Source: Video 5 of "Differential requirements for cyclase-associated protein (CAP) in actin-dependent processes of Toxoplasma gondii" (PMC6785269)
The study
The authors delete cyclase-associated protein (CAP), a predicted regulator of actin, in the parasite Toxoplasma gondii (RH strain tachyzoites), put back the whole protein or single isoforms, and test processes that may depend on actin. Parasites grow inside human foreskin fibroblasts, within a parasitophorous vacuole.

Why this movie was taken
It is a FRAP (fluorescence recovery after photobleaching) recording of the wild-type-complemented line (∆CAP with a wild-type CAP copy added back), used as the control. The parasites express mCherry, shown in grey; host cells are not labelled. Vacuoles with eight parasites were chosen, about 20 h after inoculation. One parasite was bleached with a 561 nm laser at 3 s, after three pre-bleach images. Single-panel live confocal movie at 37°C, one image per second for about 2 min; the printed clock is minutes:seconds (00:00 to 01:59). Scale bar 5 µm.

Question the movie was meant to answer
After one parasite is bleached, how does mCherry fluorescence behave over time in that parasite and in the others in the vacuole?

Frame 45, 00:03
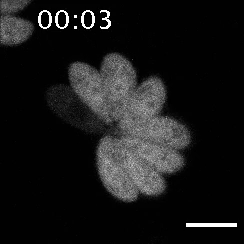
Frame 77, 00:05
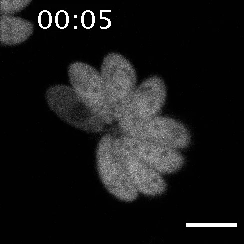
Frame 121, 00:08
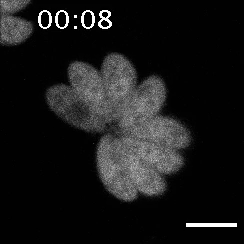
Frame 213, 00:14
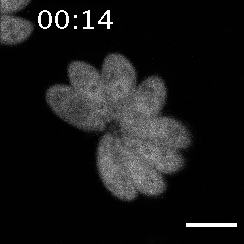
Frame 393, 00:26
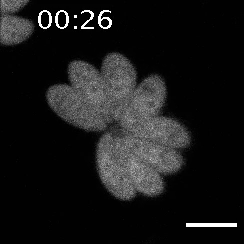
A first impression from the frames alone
Passive nuclear entry of mCherry forms a second, slower barrier behind the intercellular bridge. Seen: a rounded mid-body zone, slightly brighter than cytoplasm before the bleach, starts at about 14% against about 31% for cytoplasm. It stays dark while the cytoplasm refills, matches it by about 20-22 s, and regains its usual excess only around 40-50 s. Established: a soluble protein of this size can cross nuclear pores passively. Inference: a freely mixing patch of cytoplasm this small could not stay dark for more than ten seconds, so the disc is a membrane-bounded compartment, probably the nucleus. Cytoplasmic recovery then acts as a pulse of fluorescent protein arriving at the nuclear envelope, so this recording also contains a nuclear permeability measurement that the experiment was not designed to make. A whole-cell FRAP curve blends both barriers, so part of its slow tail may be nuclear entry and not bridge transport.

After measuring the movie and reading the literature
Parasite nucleus refills later than its cytoplasm
In three of three movies, when siblings refill a bleached Toxoplasma parasite with red protein, a mid-body disc, very probably the nucleus, follows the cytoplasm with an exchange time of about 7-11 seconds, as expected for a protein crossing the nuclear envelope unaided.

Toxoplasma siblings in one vacuole share cytoplasm, so neighbours refill a bleached parasite. The first reader saw a mid-body disc stay dark for longer than the rest. That is correct. In Video 5 the disc stands at 28% when cytoplasm is at 58% (6 s), equals it in raw brightness at 20-22 s and nears its usual 1.2-fold excess around 40-50 s. Discs of the same size 1.7 um or more away refill with half-times of 3-4 s, against 9-10 s. The disc keeps its half-radius near 0.95 um while it fades, as a compartment with a leaky wall would; a patch of slow cytoplasm would close in from its edge.

The disc appears in 3 of 3 FRAP movies, one bleached cell each. Driving it with the measured cytoplasm gives exchange times of 8-11, 7-10 and 8-10 s. In Video 6, where cytoplasm itself refills slowly, half-times differ little (16 vs 15 s) and the lag shows mainly as a deeper start that closes by about 50 s.

One unbleached donor in Video 6 points the same way: two of three nuclear spots empty more slowly than all six cytoplasmic spots; the third overlaps one. Fits to this donor are unstable and its cytoplasm-to-cytoplasm control is poor. Other unbleached nuclei show small differences of either sign. The donor supports direction only.

What is not tested: no nuclear marker, no second protein size, no nucleus bleached alone. Identity is inferred from size, place, mild mCherry enrichment and, in 2 of 3 bleached cells, a nucleolus-like spot. Passive passage at this protein size is established knowledge; the implied permeability, about 0.03-0.06 um/s, lies within the range quoted for mammalian cells.

The wider claim needs limits. A whole-parasite curve is slower than cytoplasm in 2 of 3 cells (7.9 vs 4.9 s; 9.8 vs 6.8 s) and not in dCAP (27.3 vs 26.6 s), where exchange between parasites is slower than nuclear exchange. The paper scores recovery at 116 s, when the disc has caught up, so its conclusions are not affected.

The paper does not mention this in the passages read; its curves are per parasite, from regions through the mid-body, and its stills skip the telling seconds. The nearest known result is nuclear GFP-SET8 recovery in 5-20 min (PMC5477499); mammalian work measured GFP nuclear exchange directly. I found no such measurement for a soluble protein in Toxoplasma in the searches made. It is an ordinary effect in a new organism, from three cells.

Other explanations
1. Bleach geometry (nucleus bleached harder in mid-cell). May add to the low 3 s start, together with cytoplasm refilling during the ten bleach passes. In Video 6 much of the contrast is this start difference. It does not explain a disc of constant width fading over 20 s, nor a late loss in an unbleached donor (1 donor, imprecise). About 4%.
2. Binding or slow mobility of mCherry inside the nucleus without an envelope barrier. Enrichment is only about 1.1-1.3-fold and the profile does not fill from the edge; not tested by bleaching inside a nucleus. About 4%.
3. Another membrane-bounded or crowded organelle. Size and place favour the nucleus, and a nucleolus-like spot is seen in 2 of 3 bleached cells, but no marker. About 3%.
4. Reversible mCherry dark states. A dCAP parasite in Figure 5B stays near 25-30%, so this is small. Under 1%.
5. Out-of-focus cytoplasm, drift, noise. Would dilute the contrast; drift corrected; cytoplasmic pseudo-discs do not lag. Under 1%.

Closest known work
Nearest: PMC5477499 (opened, passages on FRAP): GFP FRAP between Toxoplasma siblings recovers in about 1 min; a bleached nuclear GFP-SET8 signal recovers over 5-20 min from siblings. Same: protein reaches a bleached nucleus through the intercellular link. Differs: a nuclear enzyme, minutes, and in the passages read no nucleus-against-cytoplasm comparison for a soluble protein. Left as new: that comparison, with an exchange time, in three cells.
PMC6372287 (opened) and PMC5375643 (opened): GFP/YFP FRAP between parasites; no nuclear kinetics in the passages found.
PMC5388937 (opened): review; EGFP crosses the mammalian nuclear envelope both ways about 100-fold slower than free diffusion.
PMC5780497 (opened): FLIP in mammalian cells with a nucleus-cytoplasm model, GFP permeability 0.111 um/s. Same logic, other cells.
PMC3158749 (opened): EYFP FRAP in mammalian cells with cytoplasm, nucleus and envelope treated separately.
PMC12407827 (opened): Toxoplasma nuclear-pore components; keyword search found no passive permeability measurement.
PMC6062611 and PMC11656741 (not opened, abstract openings only): Plasmodium nuclear pores.

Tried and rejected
Drift, display saturation and neighbour blur were checked and do not explain the lag. Edge-in refilling of an immobile patch was rejected because the half-radius does not shrink steadily in any of 3 cells. That slow dCAP recovery is nuclear was rejected. Pooled donor ROIs in Videos 5 and 7 gave nuclear excesses of mostly 0.5-5%, one of -1%, with lasting offsets in Video 5: weak support. Paired fits for the Video 6 donor gave tau 4-11 s depending on the cytoplasm chosen, and the cytoplasm-to-cytoplasm control fitted poorly (rms 0.048); no rate is claimed from it. Single-spot donor curves overlap at one of six cytoplasmic spots.

